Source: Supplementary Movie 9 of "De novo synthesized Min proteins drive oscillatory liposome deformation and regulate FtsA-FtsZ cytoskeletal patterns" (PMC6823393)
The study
The authors make the E. coli proteins MinD and MinE from their genes with a purified cell-free expression system (PURE system), on supported lipid bilayers and inside cell-sized liposomes. They film where the Min proteins go and what the membrane does; there are no living cells.

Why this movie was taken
It looks at liposomes in a hypertonic external medium (100 mM sucrose added outside). The liposomes enclose the PURE system, the minD and minE genes, DnaK chaperones, extra ATP and purified eGFP-MinC, and are tethered to the chamber floor. Magenta is Texas Red lipid, marking the membrane. Green is eGFP-MinC, which binds MinD and is used to report where the Min proteins are (membrane or lumen). Confocal imaging at 37 °C. Two videos of two different liposomes play one after the other; neighbouring vesicles are also in view. Scale bar 10 µm (white bar; its length on screen differs between the two videos). Frame interval, total duration and the lipid mixture used here are not stated.

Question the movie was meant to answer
In hypertonic medium, how do the Min protein signal and the shape of the liposome membrane behave over time, and are they related?

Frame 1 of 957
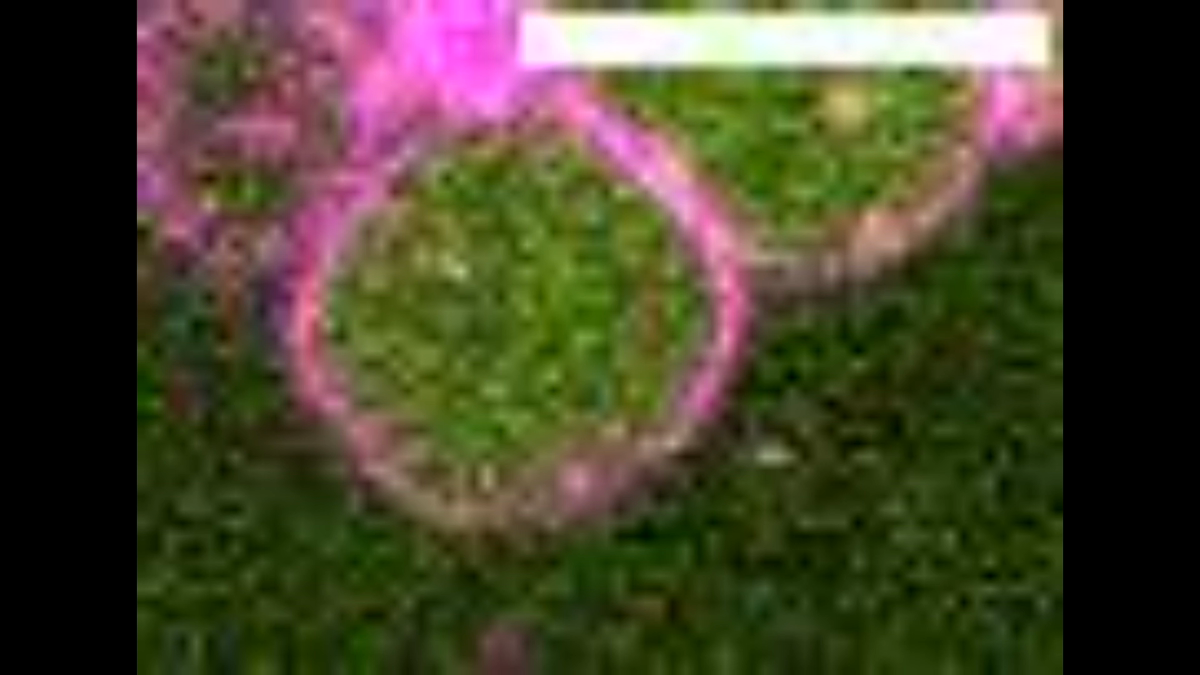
Each liposome here is a lipid bilayer enclosing a gene-expression reaction: the PURE system transcribes and translates minD and minE, and DnaK helps the products fold. MinD that binds ATP dimerises and inserts its amphipathic helices into the bilayer, where it recruits more MinD. MinE then binds it, triggers ATP hydrolysis and releases it to the lumen, where it must exchange ADP for ATP before rebinding. In other reconstitutions this cycle produces waves and oscillations. eGFP-MinC rides on MinD, so its movement between lumen and membrane reports the cycle. Sucrose outside should draw water out, leaving surplus membrane area and low tension, so the bilayer could bend under small forces. The test is whether Min binding and membrane shape then change together.

At this moment the central liposome, roughly 8 µm across, holds most of its eGFP-MinC in the lumen, which is grainy but fairly uniform and brighter than the medium outside. No distinct MinC cap marks the membrane, although the mixed signal along its lower edge may include some bound protein. The vesicle is rounded but not a perfect sphere, consistent with slack membrane, while contact with neighbours may also shape it. Probably MinD is in its released phase, but one frame cannot exclude too little MinD so far.

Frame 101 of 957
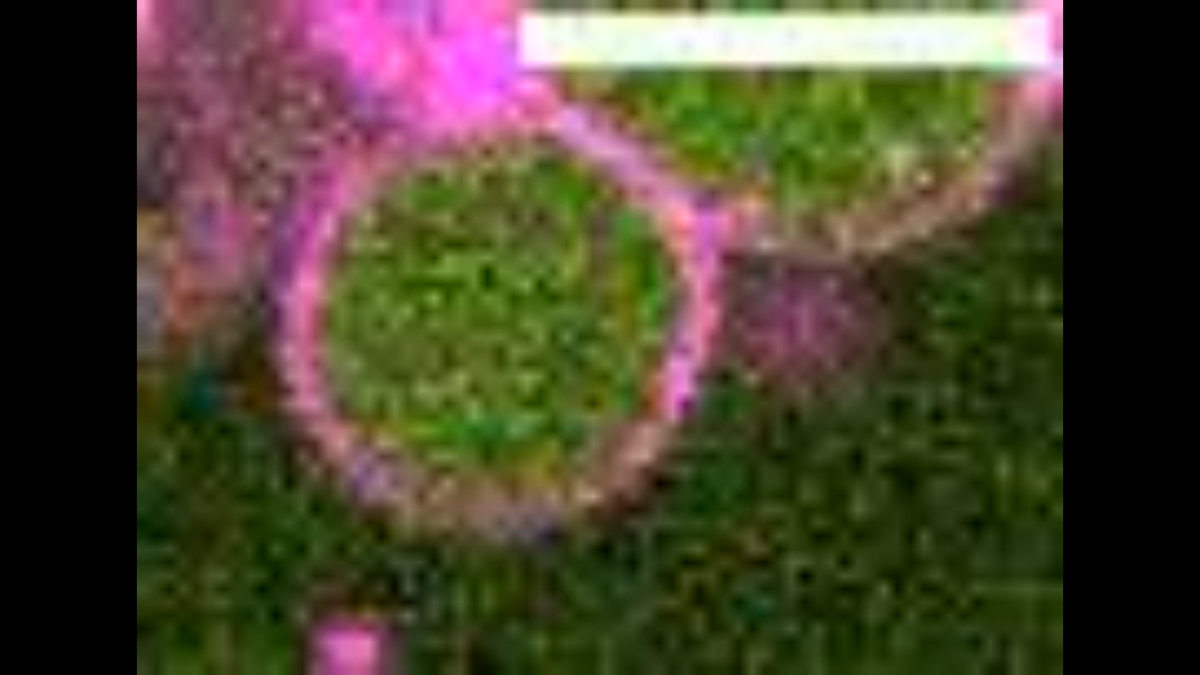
The liposome has gone through a full Min binding and release event, and its membrane changed shape one step behind. At frame 23 eGFP-MinC has left the lumen, now almost as dark as the outside, and joined the lipid signal around the rim, while the vesicle is only moderately flattened. By frame 29 it is about twice as long as wide, yet the lumen is already partly refilled. At frame 35 MinC is nearly all luminal although the vesicle is still flattened, and by 41 it is nearly round, as it remains in the later views. Binding comes before the largest deformation, and release before recovery. The earlier doubt about too little MinD is removed.

MinD helices inserting into the inner leaflet probably expand it and favour inward bending, which slack membrane would allow; MinE-driven release would then let it relax, with a delay. A small round, MinC-lined compartment indents the vesicle only around frames 29 to 34. It may be a short-lived inward bud, or a vesicle passing through the plane. The neighbour keeps MinC in its lumen throughout, arguing against a field-wide imaging change and suggesting independent cycling. One event supports coupling but does not prove cause.

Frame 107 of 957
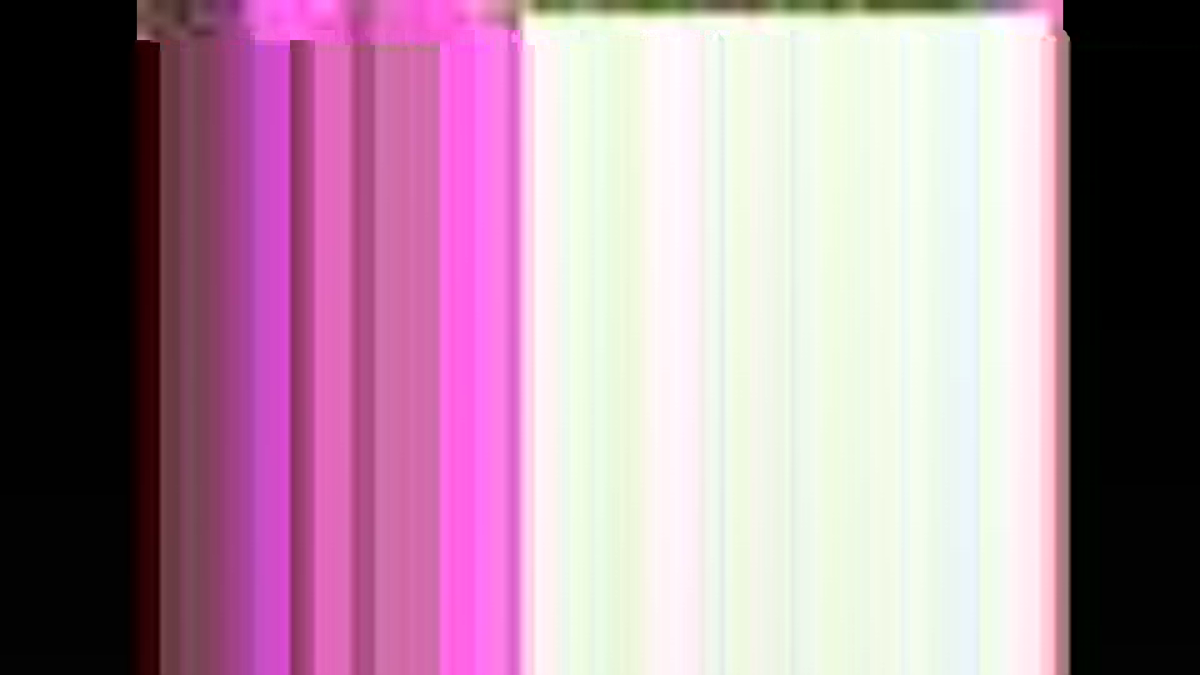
The liposome shows no readable change in Min state or shape over this interval. In the last intact image, eGFP-MinC is still spread through the lumen and the vesicle is nearly round, with its lipid rim pressed against its neighbours, so most MinD is probably still in the released phase. The current frame is a decoding failure: its vertical streaks carry no information about lipid or MinC and should not be read as MinC binding, bursting or collapse of the membrane.

The intact images just before it match down to the grain, so they are probably one exposure repeated. They therefore cannot show how long the released state lasts, or whether MinD was starting to rebind. The link between Min binding and membrane shape still rests on the one earlier event. Testing it needs another readable cycle, in which the rim gains MinC as the vesicle deforms again.

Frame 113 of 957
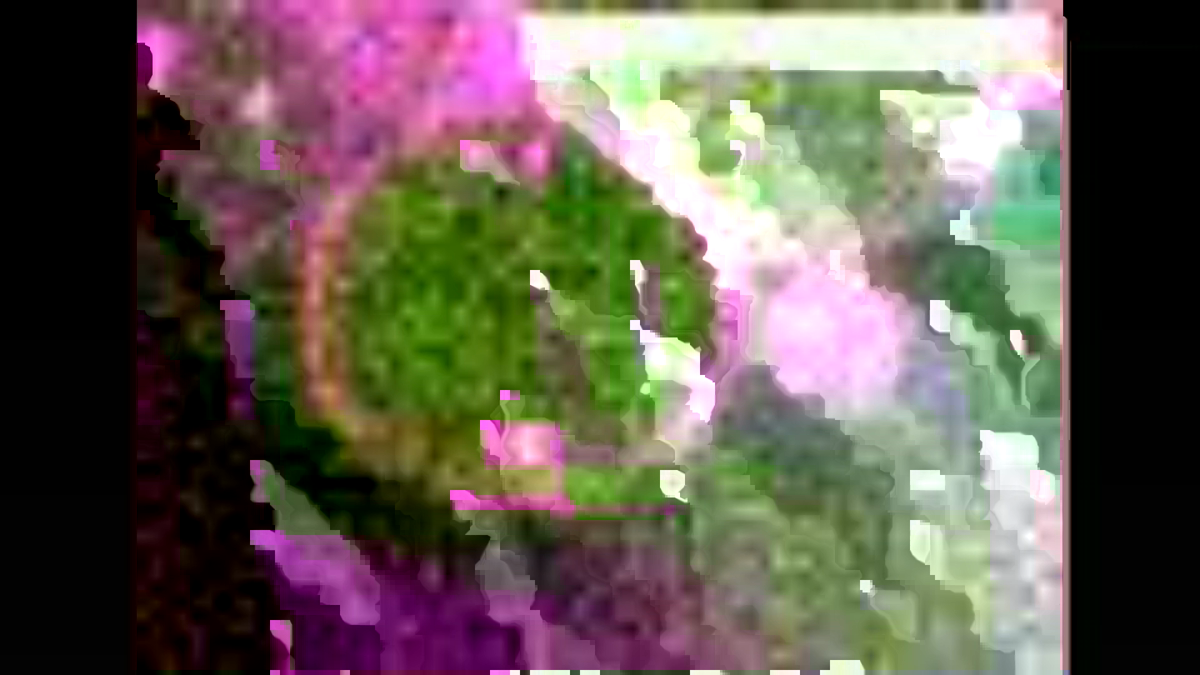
The liposome still keeps most of its eGFP-MinC in the lumen wherever the image has recovered enough to read, so MinD is probably still largely released from the membrane. The lumen remains grainy and clearly brighter in MinC than the medium beside its intact flank, and that flank curves smoothly, with no dent or bud. This confirms that the vesicle did not burst or collapse while the picture was unreadable. The flank and lower edge carry some MinC signal mixed with lipid, which could be a little bound protein or blur from the adjacent lumen.

The hard-edged patches across the opposite side and lower edge are decoding errors, so they should not be read as MinC clusters, lipid buds or membrane tears. Because damaged images can mix content from different moments, a released state with a rounded membrane fits the earlier pairing but adds only weak support, and no new binding event can be timed here.

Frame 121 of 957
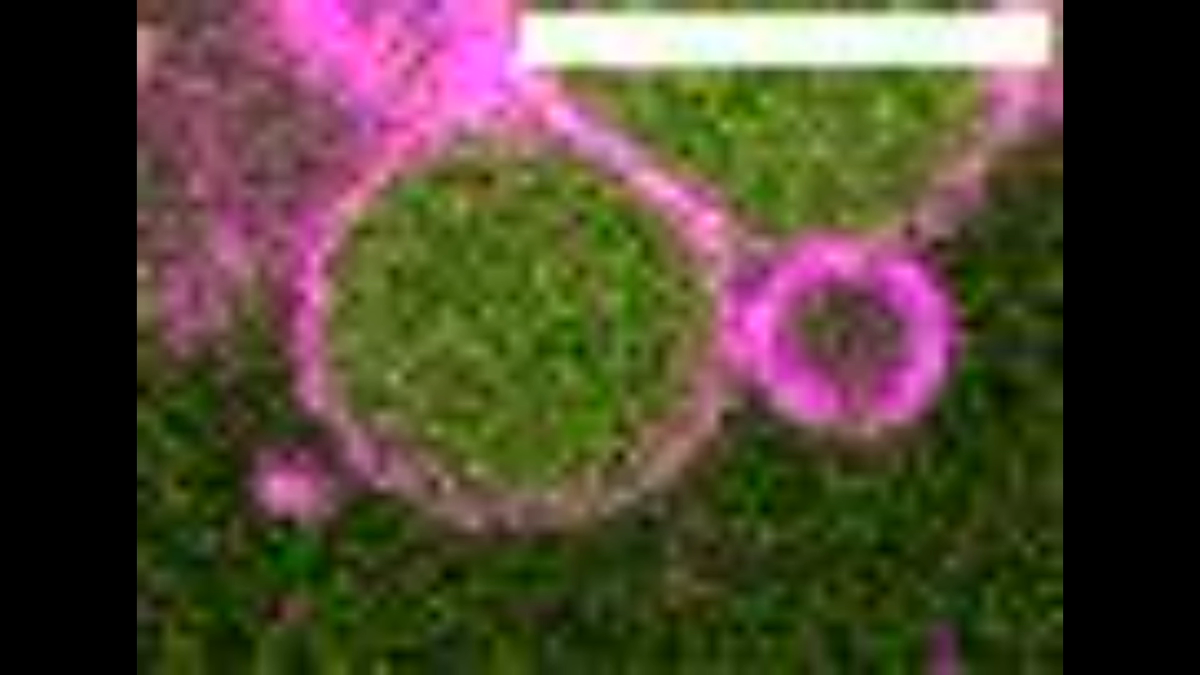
The liposome is in the released phase, now confirmed by a fully readable view: eGFP-MinC fills the lumen, the rim is mostly lipid signal, and the outline is nearly round with no bud or dent. The lower rim carries a little mixed MinC and lipid signal, which could be residual bound MinD or blur from the lumen. Its straightened side lies against the large neighbour, so adhesion or crowding probably shapes that part rather than Min binding.

That neighbour also holds MinC in its lumen, so both vesicles are released at this moment. This does not imply synchrony, since their states differed earlier. A small vesicle has also arrived against the liposome's flank: only a faint lipid haze lay there at frame 101, and nothing before, so it has moved in or come into the focal plane and could now act as a new adhesion site. It has a strong lipid ring but little MinC in its lumen or rim, so it probably encapsulated little of the protein, and its thick ring may mean several bilayers.

Released Min again accompanies a rounded membrane, but without a new binding event the cause remains untested.

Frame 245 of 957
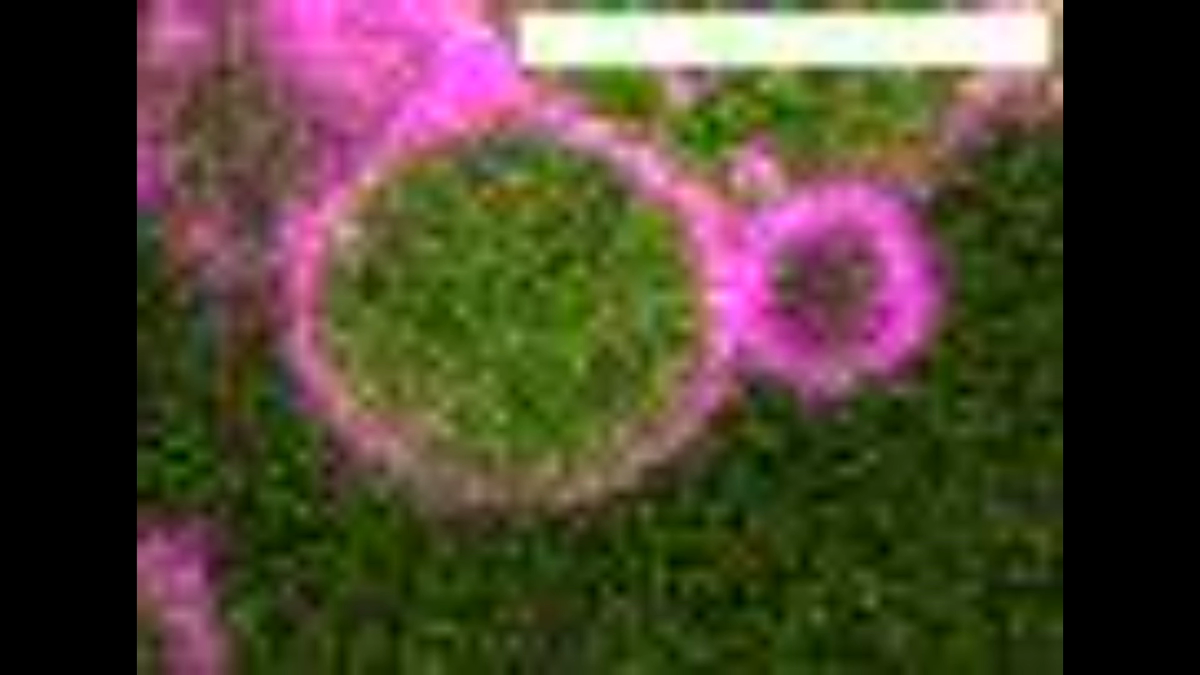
The liposome has run through two more Min binding and release events, and its membrane deformed and recovered both times, so the coupling no longer rests on one event. At frame 142 eGFP-MinC has largely left the lumen and lines the rim, and the vesicle is stretched into a pear shape tapering to the small, lipid-rich vesicle. By 151 most MinC is luminal again, yet the pear shape remains; the outline is nearly round only by 163.

The second event shows the order more fully. At 199 the lumen has just emptied and the vesicle has only a short taper; at 205 it is stretched from about 7.5 to 10 µm while the lumen begins to refill; at 217 MinC is luminal but a blunt teardrop remains; by 223 it is round. So binding precedes the largest stretch and release precedes recoil, each by roughly one image (6 frames). Bound MinD probably changes inner-leaflet area and preferred curvature, letting slack membrane stretch, while contact with the small vesicle may set the direction. The delayed recoil suggests slow membrane or adhesion relaxation after MinE-driven release. The large neighbour keeps luminal MinC throughout, so a shared osmotic pulse is unlikely. The inward bud suggested earlier does not clearly recur, so that compartment may have been a nearby vesicle.

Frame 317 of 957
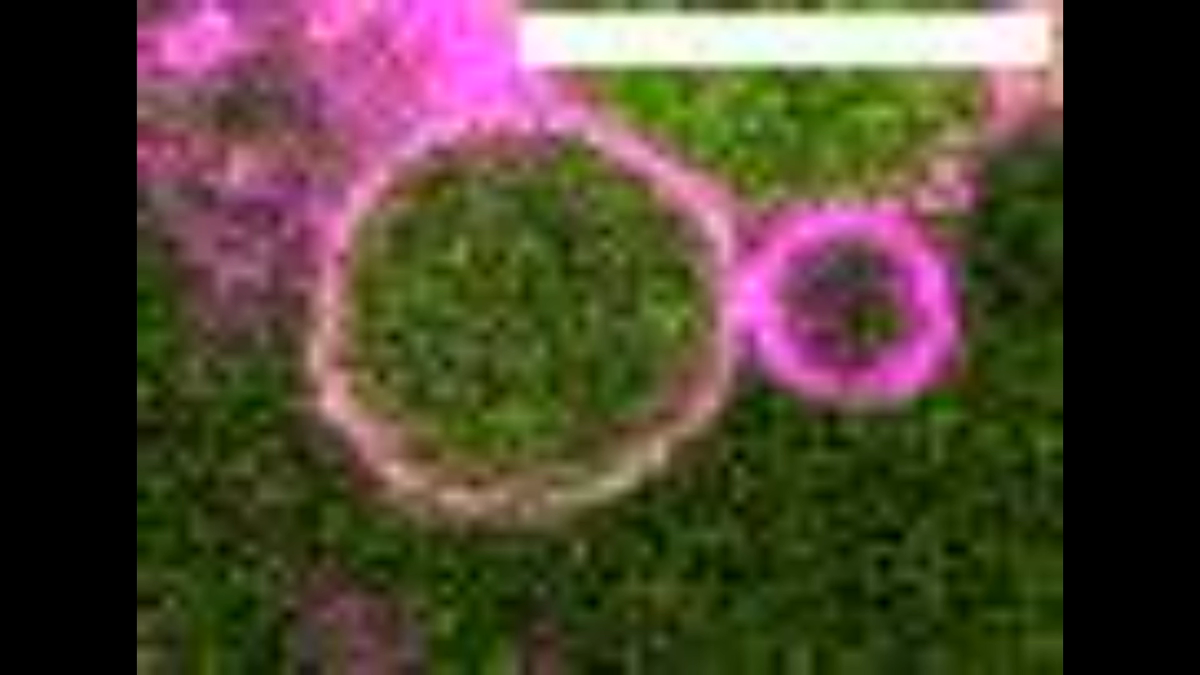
The liposome completes another Min binding and release event, then begins a further one. At frame 259 the lumen is slightly dimmer and the rim slightly richer in MinC while the outline is still round. From 263 MinD has carried eGFP-MinC to the rim, and the vesicle is drawn into a teardrop, about 10 µm long at 271, whose narrow end meets the flanks of the small lipid-rich vesicle. At 277 MinC is mostly luminal again but the teardrop persists; by 281 the outline is nearly round. The membrane therefore lags Min on the way in and on the way out.

Now, from 317, the lumen is dimmer and the rim carries more MinC, yet the vesicle is still round, repeating that order as expected if bound MinD drives the bending. Binding starts near 137, 197, 263 and 317, about 54 to 66 frames apart, whereas about 115 frames separated the first event (23) from the next with no other pulse readable between them. The cycle has probably quickened, although more MinD and MinE being made is only one possible reason. The large neighbour stays luminal. The repeated stretch toward the same small vesicle suggests that adhesion, or possibly a membrane connection, guides the shape.

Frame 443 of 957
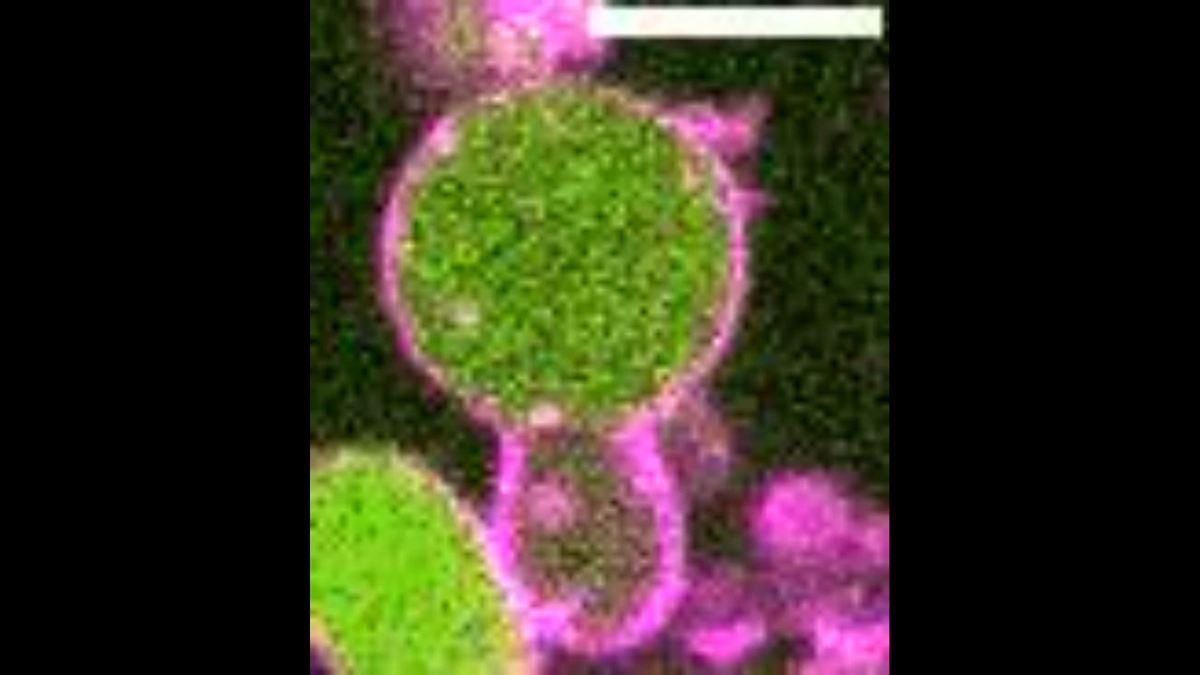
The movie has moved to a second liposome, about 12 µm across, so its differences from the previous view are not a response over time. This vesicle is in the released phase: eGFP-MinC fills its lumen and the rim is mainly lipid signal, so most MinD is probably off the membrane. The membrane is nearly round, the same pairing seen in the first liposome, but a single state cannot show that this vesicle cycles.

A lipid-rich compartment adjoins its lower side and holds much less MinC. Free exchange between the two lumens should even out soluble MinC, so a bilayer probably separates them, although lipid signal is faint across their contact. It may be an adhering vesicle rather than a Min-driven bud. The neighbouring elongated vesicle also keeps abundant luminal MinC, showing that a non-spherical shape does not by itself mean Min is bound; contact or slack membrane could explain it.

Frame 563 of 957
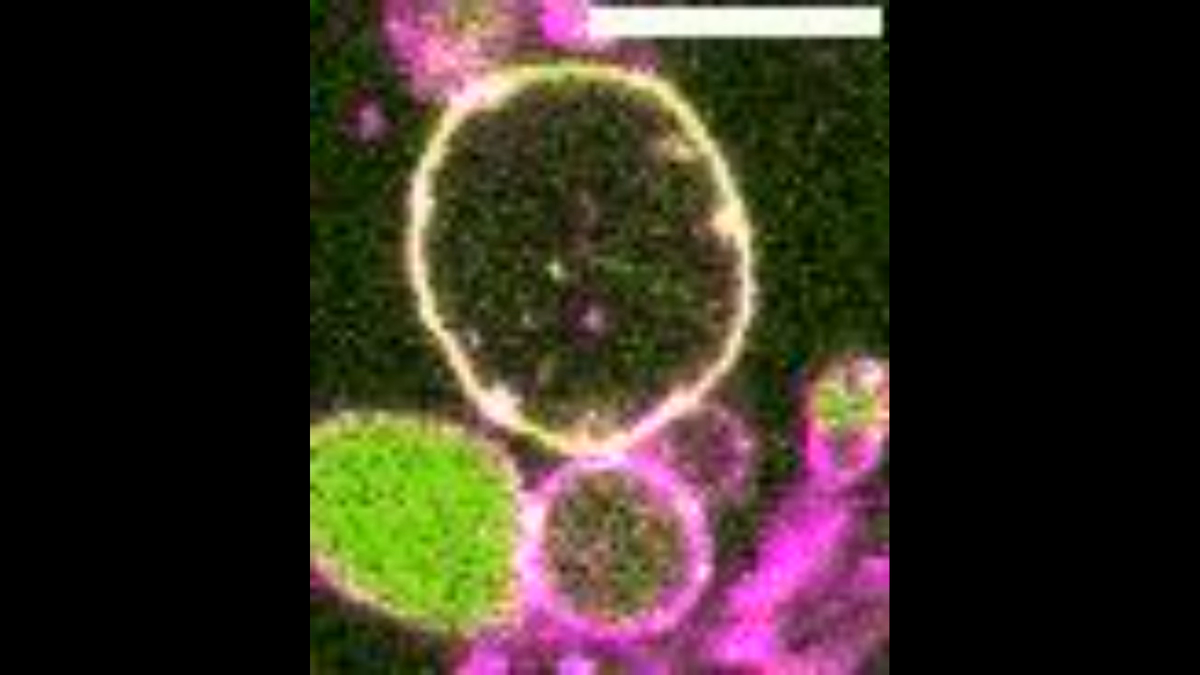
The second liposome goes through its first Min binding event in view, and its contact with the lipid-rich compartment is remodelled. MinC stays luminal through frame 538. At 539 MinD has carried most of it to the rim while the vesicle is still nearly round with a broad contact. At 545 the lumen is as dark as outside and the vesicle is drawn into a pear whose neck runs to the compartment, its largest deformation. By 551 the contact has narrowed almost to a point, and the compartment, stretched before, has become round. Now the vesicle is a mild oval with a convex end: it is already recovering although its rim is fully coated and the lumen still empty. Binding thus precedes the largest bending, but bound MinD does not hold the shape.

MinD probably changes the membrane's area or curvature enough to peel or pinch the contact back, and losing that anchor may let the vesicle round up. The compartment keeps its dim lumen and gains no continuous MinC rim, supporting a separate lumen; a prior hemifused contact, or movement through the plane, remains possible.

MinC also appears on small lipid bodies inside the liposome, most numerous at 545, suggesting MinD binds those membranes too. The neighbour changes shape modestly while keeping MinC luminal, so not every deformation requires Min binding.

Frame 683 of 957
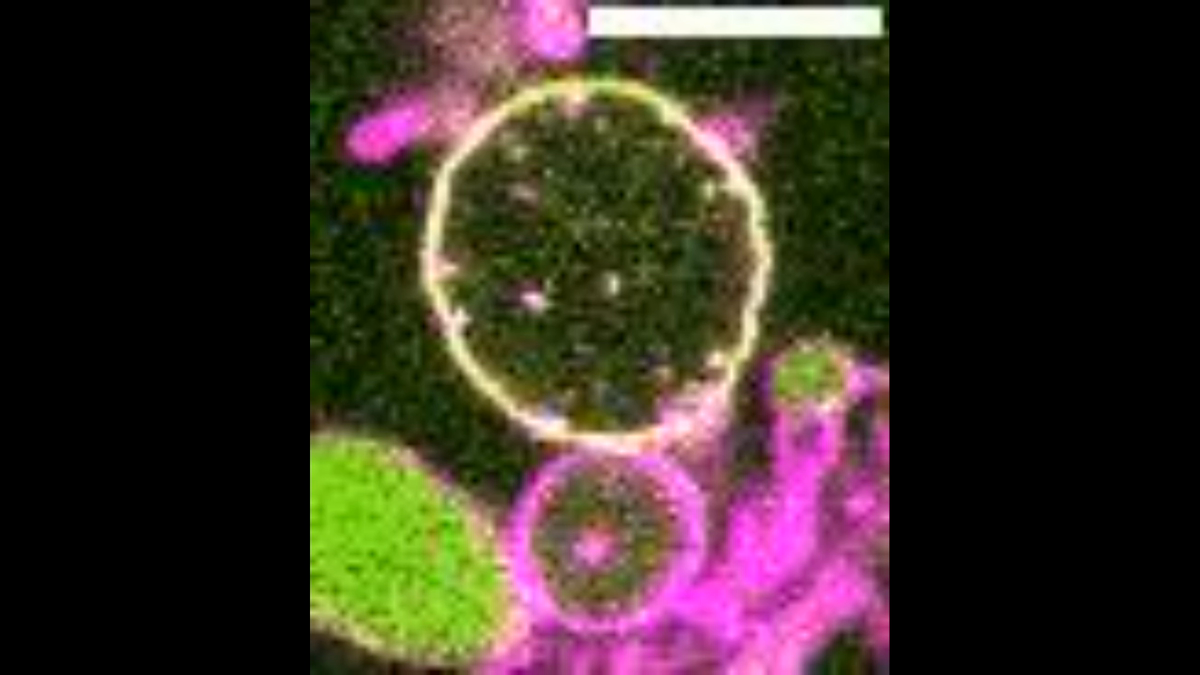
The second liposome has released Min from its membrane and then bound it again, so it too cycles. By frame 569 it is round although eGFP-MinC still lines the whole rim, and a small MinC-lined ring projects into the lumen at the contact site until about 586. Its interior lacks luminal MinC, as expected for an inward bud holding outside medium, so surplus area may have passed from elongation into this bud. As it disappears a lipid body shows just outside the contact, so a lipid vesicle shifting across the plane is also possible.

Release is not uniform: MinC leaves the flank beside that lipid body first, at 587, and the opposite arc last, near 600. The vesicle stays round with luminal MinC until 659, when the rim regains MinC while the lumen is only partly depleted and the outline is still round. By 671 the lumen is empty and the vesicle is an oval about a third longer than wide, a deformation as strong by that measure as the earlier pear though without its neck. Now it is almost round again, slightly uneven, with the rim still fully coated and MinC-positive lipid bodies, possibly buds, studding the inner face. Again binding leads bending, and the shape recovers before release. The adjoining compartment shows only brief MinC patches, and the luminal neighbour no cycle.

